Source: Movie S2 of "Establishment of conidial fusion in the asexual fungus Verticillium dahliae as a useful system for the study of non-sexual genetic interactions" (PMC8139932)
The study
The authors set up assays and live-cell imaging for somatic cell-to-cell fusion between conidia (asexual spores) and conidial germlings of this plant pathogen, and examine the growth conditions, genes and nuclear behaviour involved.

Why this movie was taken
It is part of the time-lapse description of how individual cells interact. It shows a self-pairing, meaning genetically identical cells, of isolate Ls.17 expressing histone H1-sGFP, which labels nuclei (green). The grey image is transmitted light showing cell outlines. Some red/yellow signal is also visible in the last frame; the caption does not explain it, though the study also used H1-mCherry (red nuclei) strains. In these assays conidia are incubated in water, without added nutrients, at 24 °C in multiwell plates. Single panel, widefield epifluorescence; 13 frames, with a printed clock from 00:00:00 to 02:00:00 h, so about 10 min apart. No scale bar in the frames.

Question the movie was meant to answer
How do neighbouring cells change in shape and position relative to one another over time, and what do their labelled nuclei do?

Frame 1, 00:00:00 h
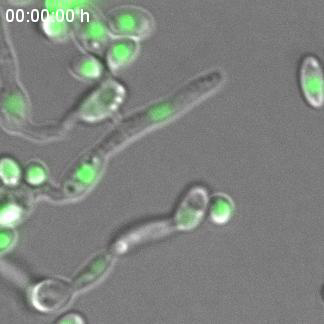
Verticillium dahliae conidia are small, usually uninucleate spores that can send out a germ tube or join neighbours through fusion bridges called conidial anastomosis tubes. In other filamentous fungi, such as Neurospora, paired cells signal chemically, grow toward each other, then dissolve the walls between them and share cytoplasm, sometimes nuclei. All cells here are genetically identical, so incompatibility between strains should not block fusion. In water without nutrients, growth must draw largely on spore reserves, and fusion may let cells pool them. Histone H1-sGFP marks chromatin, so the movie can test whether cells meet and whether nuclei move, divide or disappear.

The population is already at mixed stages. Several conidia remain ungerminated, each with one compact, bright nucleus. The central germling holds one nucleus in its swollen spore body and another along its tube, so it has probably completed a mitosis, although a nucleus gained by fusion is possible. Its tip points toward a separate, uninucleate conidium across open medium. Narrow connections link other cells, including one at this germling's base, but outlines alone cannot show whether their cytoplasm is continuous. Some linked cells have only faint, diffuse H1-sGFP or none, perhaps because their nuclei have moved, are degrading or lie out of focus.

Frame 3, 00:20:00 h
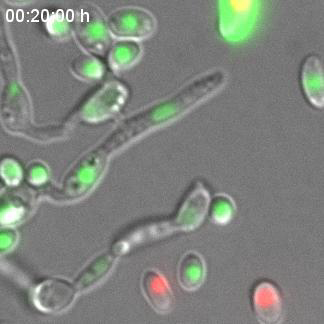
A conidium at the end of the lower chain has begun polarized outgrowth: its smooth free pole now carries a small pointed bump that was absent at 10 min. Localized wall building at this pole probably drives it, though whether it will become a germ tube or a fusion tube is unclear. The bump does not point directly at the touching round cell, and the conidium's own H1-sGFP remains faint and diffuse, so growth starts without a clearly visible compact nucleus.

In the germling at the left edge, the nucleus has moved from the spore body to the neck of its tube, mostly in the last 10 min, and looks smaller. Motors on the cytoskeleton probably pull it. The granular conidium joined to that tube, filled with even haze at 10 min, now shows a brighter H1-sGFP patch at the end nearest the tube. The central germling's tip and two nuclei hardly move, suggesting a pause.

Unattached conidia drift in, two with red nuclei, probably H1-mCherry. The population therefore probably carries two nuclear markers, even if its background is otherwise identical. A very bright cell glows throughout in the sGFP channel and also carries red signal; it could be a dying cell or the product of an earlier fusion, so it is not evidence of fusion here.

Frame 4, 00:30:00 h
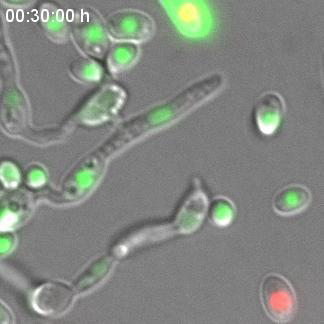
The conidium at the end of the lower chain keeps its growth confined to one spot. The bump at its free pole has lengthened into a fine projection, far thinner than the central germling's tube. Exocytosis and wall building are probably focused on a very small patch of its surface. In other fungi, fusion tubes are typically thinner than germ tubes, so the shape favours a fusion tube, but it has no partner in contact and still grows away from the adhering round cell. Its own H1-sGFP stays faint and diffuse.

The left germling's nucleus now sits slightly back toward the spore body and looks broader and dimmer. The earlier shift was therefore not a sustained migration into the tube; the fading could mean chromatin breakdown or loss of focus.

The central germling's tip has not advanced, even though a loose conidium now lies closer to it. Loose conidia have moved far while attached cells hold their places, which fits passive drift, not attraction.

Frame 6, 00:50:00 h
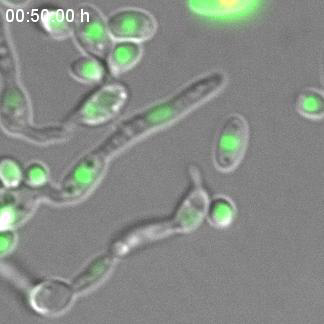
The lower chain's end conidium keeps extending its slender projection, which roughly doubles in length, with more of the gain before 40 min than after. It now has a rounded tip and leans slightly toward the central germling's tube. Sustained growth at a narrow tip strengthens the case for a fusion tube, and the lean could be early homing on a chemical signal, but open medium still separates the two cells. The conidium's H1-sGFP remains faint and diffuse, with no compact nucleus entering the projection.

The granular conidium joined to the left germling's tube again has a bright H1-sGFP patch at the end nearest that tube. A weaker patch was there at 20 min but had merged into haze at 30 and 40 min. A signal that comes and goes at one spot fits a nucleus moving in and out of focus, or chromatin changing its compaction, better than a single arrival; no nucleus was caught crossing the connection.

The central germling neither lengthens nor redistributes its two nuclei, so its pause is now at least 50 min long. Unattached conidia continue to drift past it without attaching.

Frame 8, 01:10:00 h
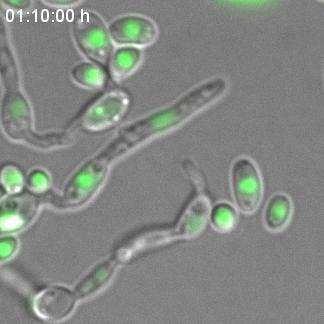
The lower chain's end conidium extends its projection again, which grows by roughly 60% and curves further toward the central germling's tube. It hardly advances before 60 min, and most of the gain follows, so wall building at the tip is probably intermittent. The large loose conidium passed close to the tip without drawing it aside; it and a smaller one now lie beside the adhering round cell. Growth away from these nearer cells suggests selective homing on the germling, though chance curvature remains possible and a clear gap remains. Diffuse H1-sGFP stays in the conidium's rear, behind a vacuole-like compartment near the projection's base, so a nucleus is not visibly leading this growth.

In the granular conidium, the H1-sGFP patch has shrunk to a small dot within a dim haze, but the dot is about as bright at its peak as the larger patch was. Chromatin may have condensed, or the nucleus may have turned or shifted focus; a simple fading is not what happened, and breakdown is not shown. The central germling's tip and both nuclei remain paused.

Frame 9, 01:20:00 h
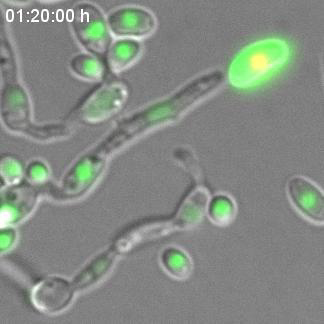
The lower chain's end conidium and the central germling both change their sites of growth in this interval. The conidium seems to be steering its projection more than lengthening it: the tip bends sharply toward the germling and forms a slightly swollen, darker hook. Wall building has probably shifted to one side of the tip, perhaps as the growth machinery reorients toward a signal. On the facing flank, the germling's wall, continuous at 70 min, now has a small notch beside the tube nucleus. This may be the first local wall remodelling in answer to the projection, which would mean signalling across open medium, but it is too small to be sure. A gap remains, and H1-sGFP stays diffuse in the conidium body, with no nucleus entering the projection.

The two loose conidia are no longer beside the adhering round cell, so their closeness was not attachment. The intensely fluorescent cell now lies at or almost at the germling's tip. It probably drifted there, since the tip has not advanced, and no bridge is visible. Its sGFP-channel glow fills the cell while red signal is nearly confined to a nucleus-sized core. That fits an H1-mCherry nucleus in a cell full of dispersed sGFP, perhaps from an earlier fusion, better than general autofluorescence, though a dying cell is not excluded.

The granular conidium's small H1-sGFP dot has given way to haze again, as its patch did after 20 min.

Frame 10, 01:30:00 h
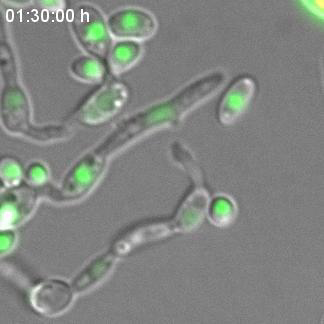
The lower chain's end conidium and the central germling now seem to be growing toward each other. The projection's hooked tip has turned to face the germling's flank and advanced slightly, becoming more pointed. Directly opposite, the faint notch in the germling's side wall has grown into a small dark bump. Probably the germling is building wall there in answer to a signal from the projection, as in the two-way homing known from Neurospora. The response began while the projection was still well short of the wall, so touch is unlikely to have triggered it. This is the best evidence so far for targeted fusion, but the bump is tiny, could be a chance side branch, and a gap remains.

The germling's main tip is still paused, so any new growth is at its side. Its tube nucleus lies close to the bump but has hardly moved, and the projection contains no visible nucleus.

The intensely fluorescent cell has left the germling's tip, so it had not fused or firmly attached. Another loose, uninucleate conidium now lies nearby, without a visible bridge.

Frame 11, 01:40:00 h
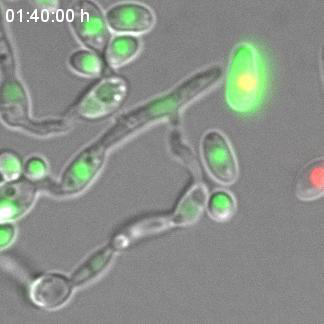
The germling is answering the lower chain's end conidium with a fusion tube of its own. In 10 min its side bump has become a short, thin peg aimed straight at the oncoming projection, which has also advanced a little. The two tips now touch or nearly touch, closing most of the remaining gap. Such matched growth makes a chance side branch much less likely and strongly favours two-way homing. The next steps would be adhesion and local wall digestion, but a paler band still separates the tips, so contact does not yet show a shared cytoplasm.

The germling's elongated nucleus, almost stationary until now, has shifted toward the peg's base by about a fifth of its own length, so that its leading end now overlaps the mouth. The cytoskeleton may be drawing it toward the new growth site. The conidium's H1-sGFP remains diffuse in its body; neither cell has sent visible nuclear signal into the tubes.

A loose conidium lies right beside the projection without diverting it, again pointing to partner choice. The intensely fluorescent cell lies beside the germling's main tip again, which still has not grown.

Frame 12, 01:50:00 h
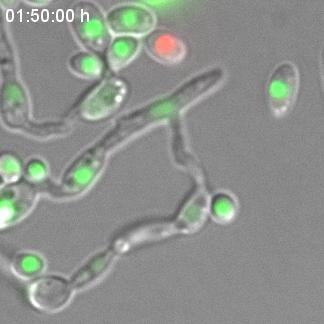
The germling and the lower chain's end conidium have now joined into what looks like one continuous fusion bridge. The paler band that separated their tips at 01:40 is gone, and dark, cytoplasm-like contents run without a visible break from the germling's flank into the former hook. The two tips have probably adhered and sealed their walls together, and local wall digestion and membrane merger may have begun. Transmitted light cannot show whether a pore is open: in another movie of this study, cells already joined in outline kept cytoplasmic GFP on one side for at least 20 min before it crossed.

The joined tubes are also getting longer. The stretch between the germling's flank and the kink of the former hook has grown by about a fifth, while the conidium's end of the tube has not, and the conidium's front has been pushed away from the germling. Wall extension has therefore probably continued near the junction as the tips met.

The germling's elongated nucleus stays at the bridge's base, with no clear H1-sGFP inside the bridge, and the conidium's signal remains faint and diffuse. Joining therefore comes before any visible nuclear transfer.

The loose conidium beside the projection and the intensely fluorescent cell at the germling's tip have both gone, confirming that neither was firmly attached.

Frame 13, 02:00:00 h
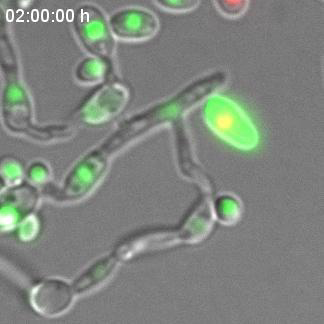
The fusion bridge between the germling and the lower chain's end conidium persists and is still lengthening. Its contents remain continuous in outline, the former hook's kink has opened into a gentler bend, and the stretch between the germling's flank and the kink has grown by about another fifth. The conidium's front has moved further from the germling, more than the rest of its chain has, so the bridge probably pushes the cells apart as its wall extends or straightens. The seal therefore holds, although an open pore or shared cytoplasm remains unproven.

The germling's tube nucleus has become shorter and moved on along the tube until it is centred on the bridge mouth, but no clear H1-sGFP enters the bridge. Over these two hours, the cells built a connection from both sides without visible nuclear transfer, while the germling's main tip stayed paused.

The left germling's nucleus at the tube neck is brighter than at any earlier time, and the granular conidium's patch has brightened too. Such recoveries fit changes in focus or chromatin compaction better than lasting breakdown of these nuclei.

The conidium beside the neck of the granular one has left, so it was probably not fused. The intensely fluorescent cell is back beside the germling, without a visible bridge; its mixed signal does not show fusion here.

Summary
Verticillium dahliae cells can join into a network by local wall growth toward a partner. Diffusible signals probably guide this, as in Neurospora. Some cells were already linked at 00:00, so their fusion was not seen. By 00:20 the end conidium of the lower chain had begun building a narrow outgrowth; by 01:10 it had lengthened in spurts and curved toward the central germling. At 01:20 its tip formed a hook and a faint notch appeared in the germling's facing wall; by 01:30 the notch had become a small bump. That bump became a short peg nearly touching the projection at 01:40. By 01:50 the two looked like one continuous bridge, which persisted and kept lengthening to 02:00. The germling's main tip stayed paused throughout, so growth was invested in the bridge. Its spore-body nucleus stayed in place; its tube nucleus moved toward the peg at 01:40 and was centred on the bridge mouth by 02:00. The conidium's H1-sGFP stayed faint and diffuse. Loose conidia mostly drifted past.

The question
The movie answers the question partly. It clearly shows how cells change shape and relative position: one partner extends and turns (00:20 to 01:20), the other responds from its side (01:20 to 01:40), and they join (by 01:50). Attached cells largely kept their places until then, so growth, not cell movement, closed the gap.

The nuclear answer is limited. No nucleus visibly divided or entered the bridge; the germling's tube nucleus only shifted to its mouth and shortened. Fading and brightening in other cells cannot be separated from focus changes. Cytoplasmic continuity is unproven. The movie also ends too soon: in V. dahliae many fused pairs never transfer a nucleus, and in self-pairings that do, one partner's nucleus typically divides 20 to 150 min after fusion and a daughter then crosses (PMC8385987).

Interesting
First, the initiating conidium showed no compact nucleus. Its chromatin may already be degraded, as happens to the resident nucleus of a recipient cell in V. dahliae (PMC8385987), while cytoplasm from the chain sustains growth. Another movie of this study shows a compact nucleus turning into a similar haze. Here the haze also lost about a third of its signal over two hours, while the central germling's spore-body nucleus showed no comparable lasting loss. The cause remains uncertain. DNA staining, focal stacks and a cytoplasmic tracer would test this.

Second, the germling answered from its flank, beside its tube nucleus, while its main tip stayed idle; the nucleus then moved to the new mouth. The incoming signal may set a new growth site, perhaps where the nucleus or its microtubules favour it, and the site may in turn draw the nucleus. I am fairly confident of the response and the shift, but the link rests on one cell. Imaging polarity markers, many pairs and signalling mutants would help.

Third, between 01:40 and 02:00 the bridge lengthened by almost half between the germling's flank and the kink, and the conidium moved away from the germling beyond the general drift. A non-self pair in this study likewise kept enlarging its loop after its tips met. Continued wall growth or turgor may push joined cells apart; straightening or rotation could contribute, so confidence in the cause is moderate. Finer time steps, wall labelling and osmotic shifts would test this.

